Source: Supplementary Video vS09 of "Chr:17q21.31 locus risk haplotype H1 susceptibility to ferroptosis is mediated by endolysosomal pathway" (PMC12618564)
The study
The authors make neurons from human iPSCs of healthy donors carrying the H1 or H2 haplotype of the chr:17q21.31 (MAPT) locus. They impose mild chronic oxidative stress by leaving antioxidants out of the medium for weeks, and test how the neurons respond.

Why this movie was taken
It is one of a set of live/dead recordings of several H1 and H2 lines. This one shows the H1 line "diku": neurons differentiated by inducible NGN2 from neural progenitors, after 5 weeks without antioxidants, at day 9 of neuronal maturation. Cells carry a LIVE/DEAD kit: green is calcein, which marks living cells (cell bodies and neurites); red/orange is the kit's dead-cell dye, which marks nuclei of cells with a damaged membrane. Single panel, spinning-disk confocal, tiled fields. The printed clock runs from 0 to 22 h 42 min over 21 frames (about 68 min apart by the clock; the methods state 60 min). Scale bar 100 µm.

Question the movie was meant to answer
Do living and dead neurons, and their neurites, change over about a day without antioxidants, and if so, when and where in the field?

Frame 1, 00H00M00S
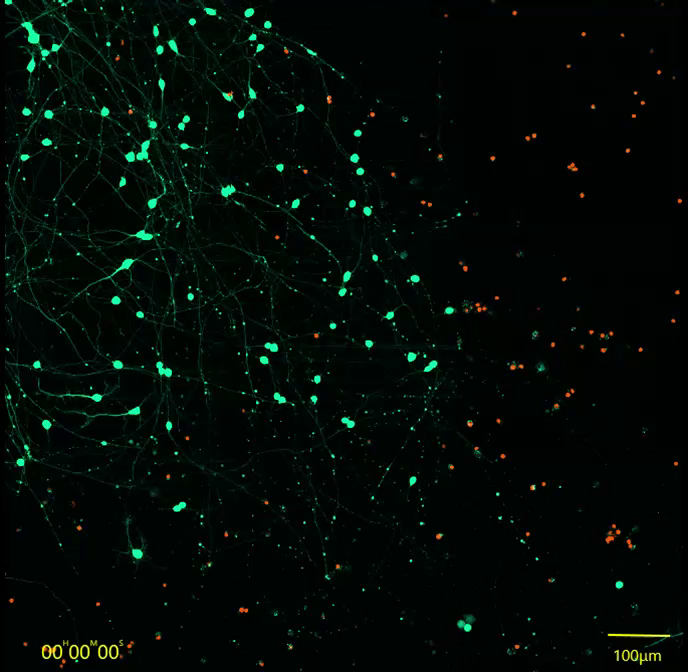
These are human neurons of the H1 MAPT haplotype, made by NGN2 expression, with cell bodies that extend long neurites into a shared network. Neurons respire heavily and constantly produce reactive oxygen species, normally held in check by their own enzymes and by antioxidants in the medium. Five weeks without that supplement should make any weakness in defence, membrane integrity or axon maintenance visible. Calcein stays in cells with active esterases and a sealed membrane; the dead-cell dye reaches DNA only once the membrane has failed. The recording asks whether cells cross from one state to the other over about a day, and whether neurites fail with them or before them.

At the start, survival is already sharply zoned. One region holds many calcein-filled somata, some with tapering processes, joined by long, mostly continuous neurites; only scattered dead nuclei lie among them. Beyond its margin, dead nuclei are common and living cells and neurites nearly absent. These deaths predate the movie, so the frame cannot say when or why they occurred; uneven plating could contribute. Toward the margin, calcein lies in rows of dots along thin tracks, probably beaded or fragmenting neurites, though some beads could be normal varicosities. Several rounded somata there show no obvious processes, perhaps stressed or poorly attached.

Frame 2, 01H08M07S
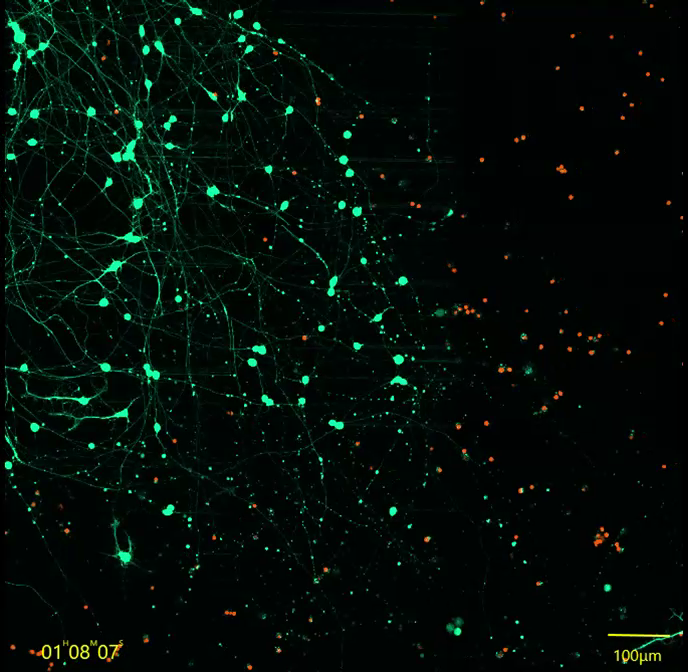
Nearly all the calcein-filled neurons stay sealed through this first hour, while cells outside the network that had already lost their calcein now let the dead-cell dye reach their DNA. Some 17 further nuclei stain, mostly beyond the margin and none where a bright soma stood; nuclei already stained do not brighten, so focus or gain is not the reason. Several lie beside granular calcein remnants. These cells probably failed before the recording and are only now staining, or the dye is still reaching them. Calcein brightens in neurites throughout the network, probably from continued dye loading and esterase cleavage rather than outgrowth, so the denser dots near the margin do not yet prove new fragmentation.

Among the living cells, change is confined to the margin. One soma beside a cluster of dead nuclei falls from bright calcein to a faint, diffuse remnant, suggesting that its membrane has begun to leak, although no stained nucleus marks it yet. A two-lobed profile, probably two adjoining somata, and another soma nearby are displaced by about 35–45 µm relative to stationary neighbours, if I match them correctly; weak adhesion or pull from attached neurites could explain this.

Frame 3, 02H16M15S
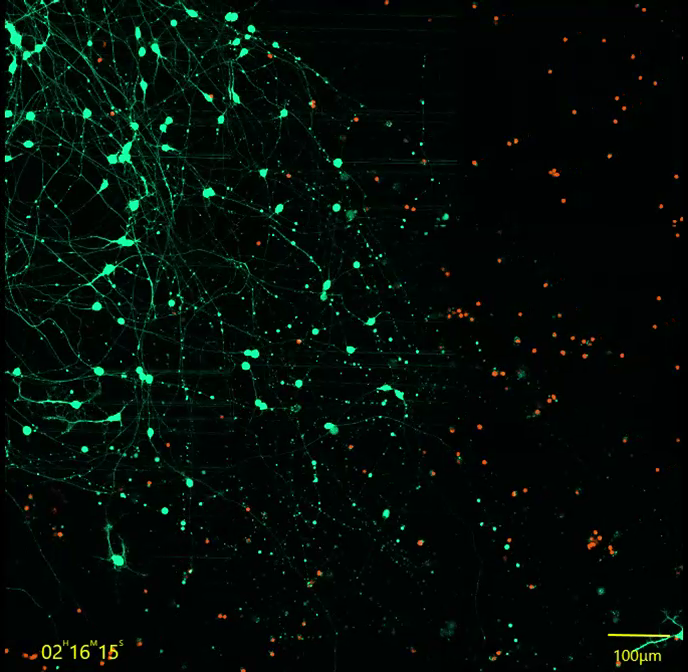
Calcein-filled neurons at the edge of the surviving network are now losing membrane integrity, the first clear wave of death among cells that were alive at the start. About eight rounded somata that held bright calcein an hour ago are now faint, often granular remnants, most of them along the outer margin. Some lie about 20 µm from neighbours that stay bright, so focus or bleaching cannot explain the loss. The membrane has probably ruptured or become leaky, as in late apoptosis or necrosis. Only one remnant shows a faint dead-nucleus signal; dye binding may lag behind calcein loss in the others. This supports the earlier reading of the faded marginal soma as a dying cell.

Deeper in, most somata with processes remain sealed. Some neurite segments between core and margin that looked continuous now appear as rows of beads, suggesting focal swelling or fragmentation. The network as a whole has not yet lost traceable neurite length, so this damage is still local. The deaths favour poorly connected marginal cells, consistent with local vulnerability, but the frames do not show that oxidative stress is the cause.

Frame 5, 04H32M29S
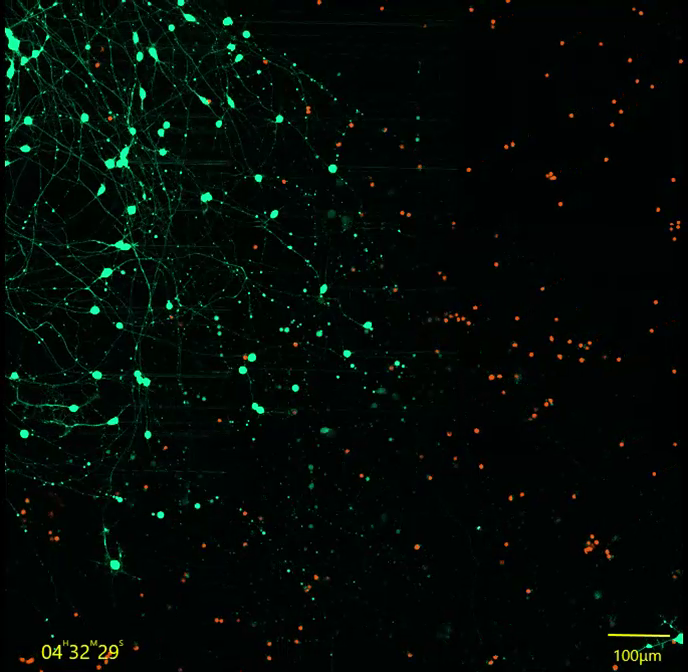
The front of neuronal death is moving inward, and some cells can now be followed from living to dead. One of two touching somata, between core and margin, loses its calcein by 3 h 24 min, and a stained nucleus lies in its place at 4 h 32 min while its partner stays bright. Another rounded soma nearer the margin follows the same order, and at least two that had lost calcein by 2 h 16 min are also stained now. Dead-dye binding therefore lags calcein loss, in these cells by about one to two hours.

Shape can fail first. Two neighbouring elongated somata near the margin, each with processes, round up and lose those processes by 3 h 24 min, then are only faint remnants at 4 h 32 min. Their cytoskeleton and adhesion probably collapsed while their membranes still held calcein. Neurites are failing too: a long continuous process across the lower margin disappears, tracts beside the core become rows of beads, and many older beads fade, probably as isolated fragments lose integrity. Bleaching may add to the dimming but would not break up processes. Most core somata remain sealed, so vulnerability is still strongest at the edge.

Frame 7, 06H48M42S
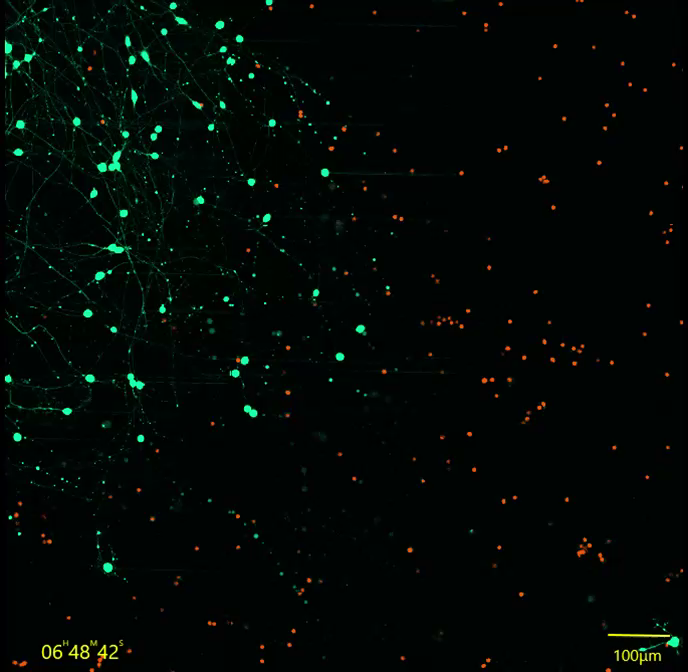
The neurons are losing their neurites faster than their cell bodies, and the damage has now reached the core. Traceable neurite length is down to about a third of its peak, while roughly seven in ten somata still hold bright calcein. Between core and margin, a looping neurite breaks into beads by 5 h 41 min and is mostly gone by 6 h 49 min. Many somata stay bright while their processes bead or vanish, including one at the margin that becomes round and bare and an outlying neuron near the lower edge. This suggests that axons fail while the soma membrane still holds, perhaps through local energy or calcium failure. Thin processes are also most sensitive to focus and bleaching, whereas bright somata can dim without showing it, so some of the difference may not be real.

Deaths continue, mostly outside the core. A branched soma at its lower edge collapses to a faint remnant, and two rounded somata are replaced by stained nuclei, each losing calcein and staining within a single interval. An older marginal remnant stays unstained more than four hours after its calcein went. The lag therefore ranges from under one hour to several, suggesting that some membranes tear at once while others leak first.

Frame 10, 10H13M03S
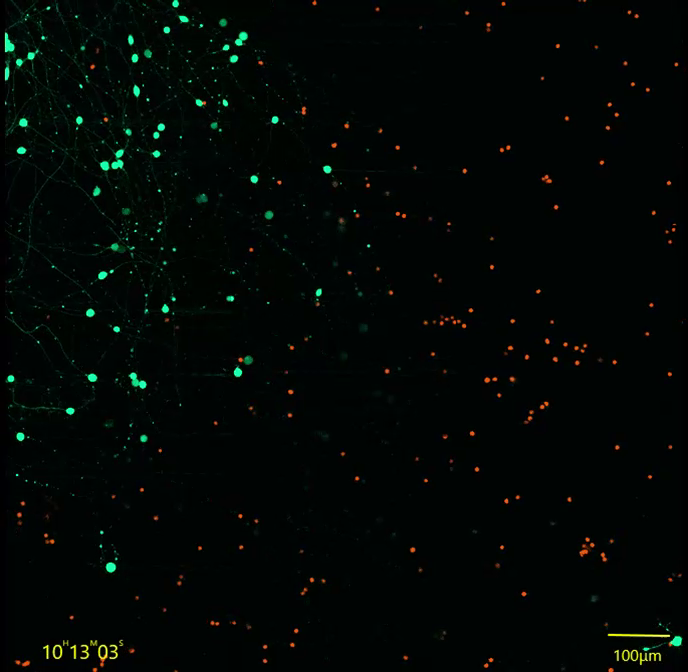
Calcein loss has now entered the core: of two touching somata there, one dims by 7 h 57 min and the other by 10 h 13 min. Their thick shared tract stays largely continuous until 9 h 05 min, then breaks into beads as the second soma dims. If it belongs to that cell, neurite loss need not precede soma failure. Across the network, though, only about a tenth of the peak neurite length can still be traced, while half or more of the somata stay bright.

Several somata here and at the margin lose calcein gradually over one to three hours, and one elongated cell rounds up before dimming. They remain as pale discs without nuclear dye, which suggests slow leakage, dye export or falling esterase activity rather than rupture. Two adjoining rounded cells instead vanish within one interval, and nuclear staining later appears at their site, as expected if their membranes tore. An old marginal remnant stains only now, about eight hours after its calcein went, confirming that dead-dye signal can lag by hours.

The bare outlying neuron near the lower edge still holds calcein over three hours later, and an isolated neuron among the dead nuclei survives with its processes, so neither neurite loss nor position alone predicts prompt death.

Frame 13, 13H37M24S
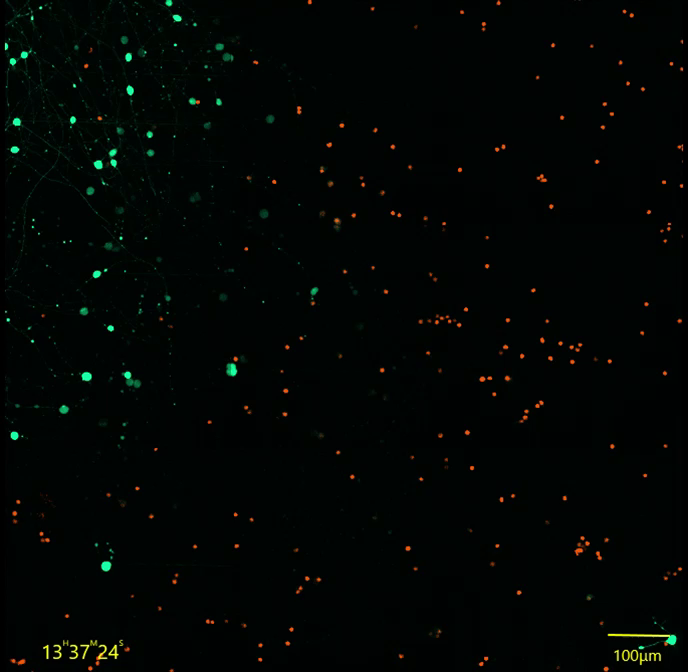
Neurons are now losing calcein faster than at any earlier time, and the surviving network is shrinking toward its core: about half of the somata still bright at 10 h 13 min are dim or gone. Of the two bright somata between core and margin, one fades in steps, while the other stays bright to 11 h 21 min and has lost its calcein by 12 h 29 min; both sites now hold stained nuclei. Many core somata instead dim over one to three hours and persist as unstained pale discs, and a core-edge soma disappears within one interval without a new nucleus there. Abrupt membrane failure and slow calcein loss therefore coexist, perhaps because cells begin with different energy or calcium reserves.

A long core neurite stays largely continuous through 12 h 29 min, then is reduced to a few beads, too fast for bleaching. One marginal soma becomes larger and lobed while keeping calcein, suggesting swelling or blebbing before its membrane fails, though an overlapping cell is possible.

Other core tracts persist, as do the bare outlying neuron and the isolated neuron with processes, confirming that position and neurite loss predict survival only loosely.

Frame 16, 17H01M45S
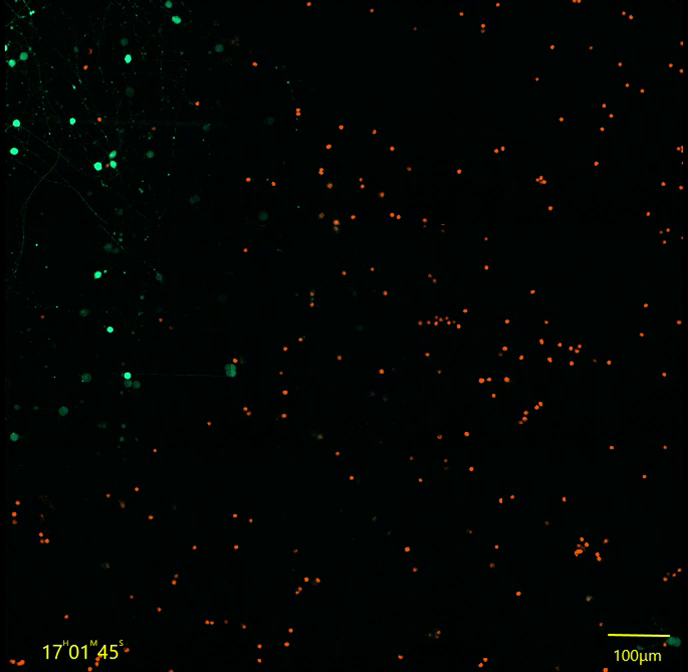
The surviving neurons keep losing calcein deep in the core, where about half of the somata bright at 13 h 37 min are now dim or gone. Fewer cells are lost than in the preceding three hours because few remain, so the risk to each survivor has not clearly changed. Both outliers I had followed fail: the bare neuron near the lower edge loses its calcein within one interval, nearly seven hours after I noted its missing neurites, with only faint nuclear staining by 17 h. The isolated neuron instead dims over about two hours and its processes fade. Their resistance was delay, not escape.

The lobed marginal soma dims gradually, consistent with swelling before leakage. A core soma fades from 14 h 45 min, while another, already pale, vanishes within that first hour. A pale disc can thus still be a body with calcein left to lose, perhaps by rupture. Touching somata elsewhere in the core stay bright, so bleaching alone cannot explain these losses; energy or ion-balance failure is a plausible, unmeasured cause.

Two long core neurites persist but look thinner and more beaded, and many isolated beads disappear. The straight line between two marginal somata is probably a scanning streak, not outgrowth.

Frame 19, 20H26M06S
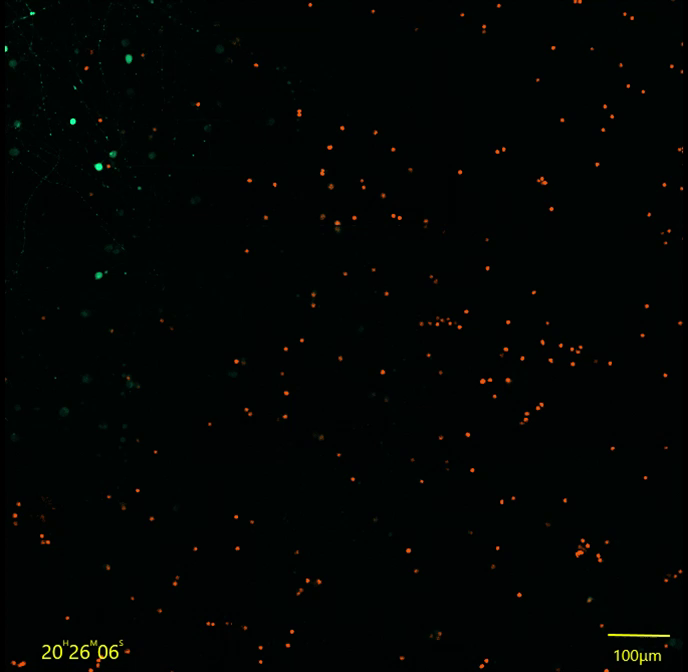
Only a handful of neurons still hold bright calcein, as failure spreads through what is left of the core. Two bright, rounded somata at its lower margin lose their calcein within the first hour, and both sites later hold stained nuclei, the pattern expected when a membrane tears. Two core neighbours instead fade in sequence, one by 18 h and the other by 20 h 26 min, and leave pale, unstained discs. The lobed marginal soma shrinks and dims over two to three hours, as a swollen, leaking cell would. Abrupt and slow failure thus continue side by side.

In a core trio, two somata dim, one nearly disappearing, while the third stays bright micrometres away. Even direct neighbours therefore differ in resistance, perhaps through their energy or antioxidant reserves.

An old marginal remnant stains only now, so new nuclei partly record earlier deaths. It stains as strongly as earlier nuclei, so the dead-cell dye has not run out. The two long core neurites survive only as faint rows of beads, probably as their fragments lose integrity, though weak signal exaggerates the gaps. No regrowth is visible.

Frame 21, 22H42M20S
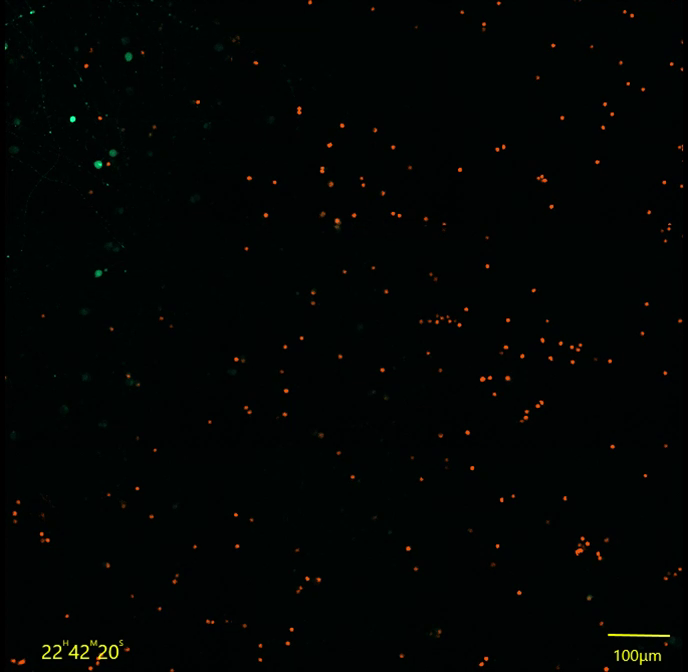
The last neurons are failing, and the network has almost no intact neurites left. The survivor of the core trio still holds dense calcein at 21 h 34 min, but by 22 h 42 min it is paler with one bright spot. It has not enlarged, so leakage or dye loss fits better than swelling. A soma deeper in the core dims over both intervals, and one at the core's lower edge fades more gently. A single compact soma stays bright, so resistance still differs between close neighbours. The remaining rows of neurite beads fade further, with no regrowth.

Almost no new nuclei stain, and many core somata that faded slowly remain unstained hours later, whereas most sites where an outer soma lost its calcein gained a stained nucleus. Calcein loss in the core therefore need not mean that the membrane has opened to the dead-cell dye; dye efflux, falling esterase activity or bleaching may contribute.

Over the day, loss spread from margin to core, often taking neurites before somata. Without an antioxidant-fed control here, oxidative stress remains a plausible cause; imaging or dye toxicity could add to it.

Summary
These H1 neurons depend on energy-hungry, ion-balanced membranes along very long neurites. Calcein reports esterase activity and a membrane tight enough to hold it, while the dead-cell dye reports nuclei it can reach. At 0 h a connected core of roughly 70–80 living somata bordered a zone of older dead nuclei. In the first hour some 17 more nuclei stained, none of them where a bright soma stood. Rounded marginal somata began losing calcein by 2 h 16 min, and some of their sites held stained nuclei by 4 h 32 min. By 6 h 49 min only about a third of the neurite length could be traced, against roughly 70% of somata. By 10 h 13 min the outer network was nearly gone and core somata were fading. Loss was fastest between 10 and 13.6 h, when about half of the remaining somata faded. By 17 h an isolated neuron and a bare outlier that had long resisted had failed too. By 22 h 42 min one compact soma was bright, a few were pale, and neurites were faint beads. No regrowth was visible. The pattern suggests progressive failure of neurites and membranes, probably from energy or ion imbalance, neither measured here.

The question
The movie answers the descriptive question clearly and the causal one not at all. Living somata and neurites are lost almost completely within a day, broadly from margin to core. The 0 h and 2 h 16 min frames show the first marginal losses, 10 h 13 min shows the collapsed outer network, and 17 h 02 min and 22 h 42 min show core failure. Stained nuclei roughly double, mostly in the first half. The earliest additions lie where calcein had already gone; later ones mark sites of lost somata. They lag or undercount calcein loss, so the exact time of death is uncertain. In companion live/dead recordings without antioxidants, another H1 line faded almost as far, while two H2 lines kept over a third of their bright calcein area at about 22 h. Such dye and imaging conditions therefore do not always erase calcein, but those H2 cultures were older (days 12 and 21) and more clustered, so haplotype cannot be assigned. Higher-magnification recordings of this H1 line show neurites mostly continuous with antioxidants and heavily beaded without. That links beading, but not yet this death, to the treatment.

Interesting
Somata failed in two ways. Some lost calcein within one interval, and most of those sites later stained. Others, mainly in the core, faded over hours into pale discs; after 13.6 h none of about eight such cells stained, against about half of those that failed quickly. About two thirds of outer soma sites stained by the end, but only about a quarter in the core. Core cells might export calcein or lose esterase activity before rupturing. Dye depletion is unlikely, because late nuclei stained as brightly as early ones. The difference is fairly clear, its meaning is not. Annexin V and ATP imaging would test it.

Many neurites beaded while their somata stayed bright, but some core tracts outlasted nearby somata. This could be a local axon-degeneration programme. In injured mouse sensory axons, SARM1 activity leads from ATP loss through calcium influx to membrane failure and fragmentation (PMC8612704). Confidence is moderate for the order and low for the mechanism. Sparse labelling, axonal calcium or NAD⁺ sensors and SARM1 inhibition would help.

Loss moved inward, yet touching somata failed hours apart. Connectivity or density may protect cells, modified by individual reserves, but plating differences could mimic this. Confidence is moderate. Controlled plating, single-cell redox sensors and unilluminated, endpoint-stained fields would separate these from phototoxicity.

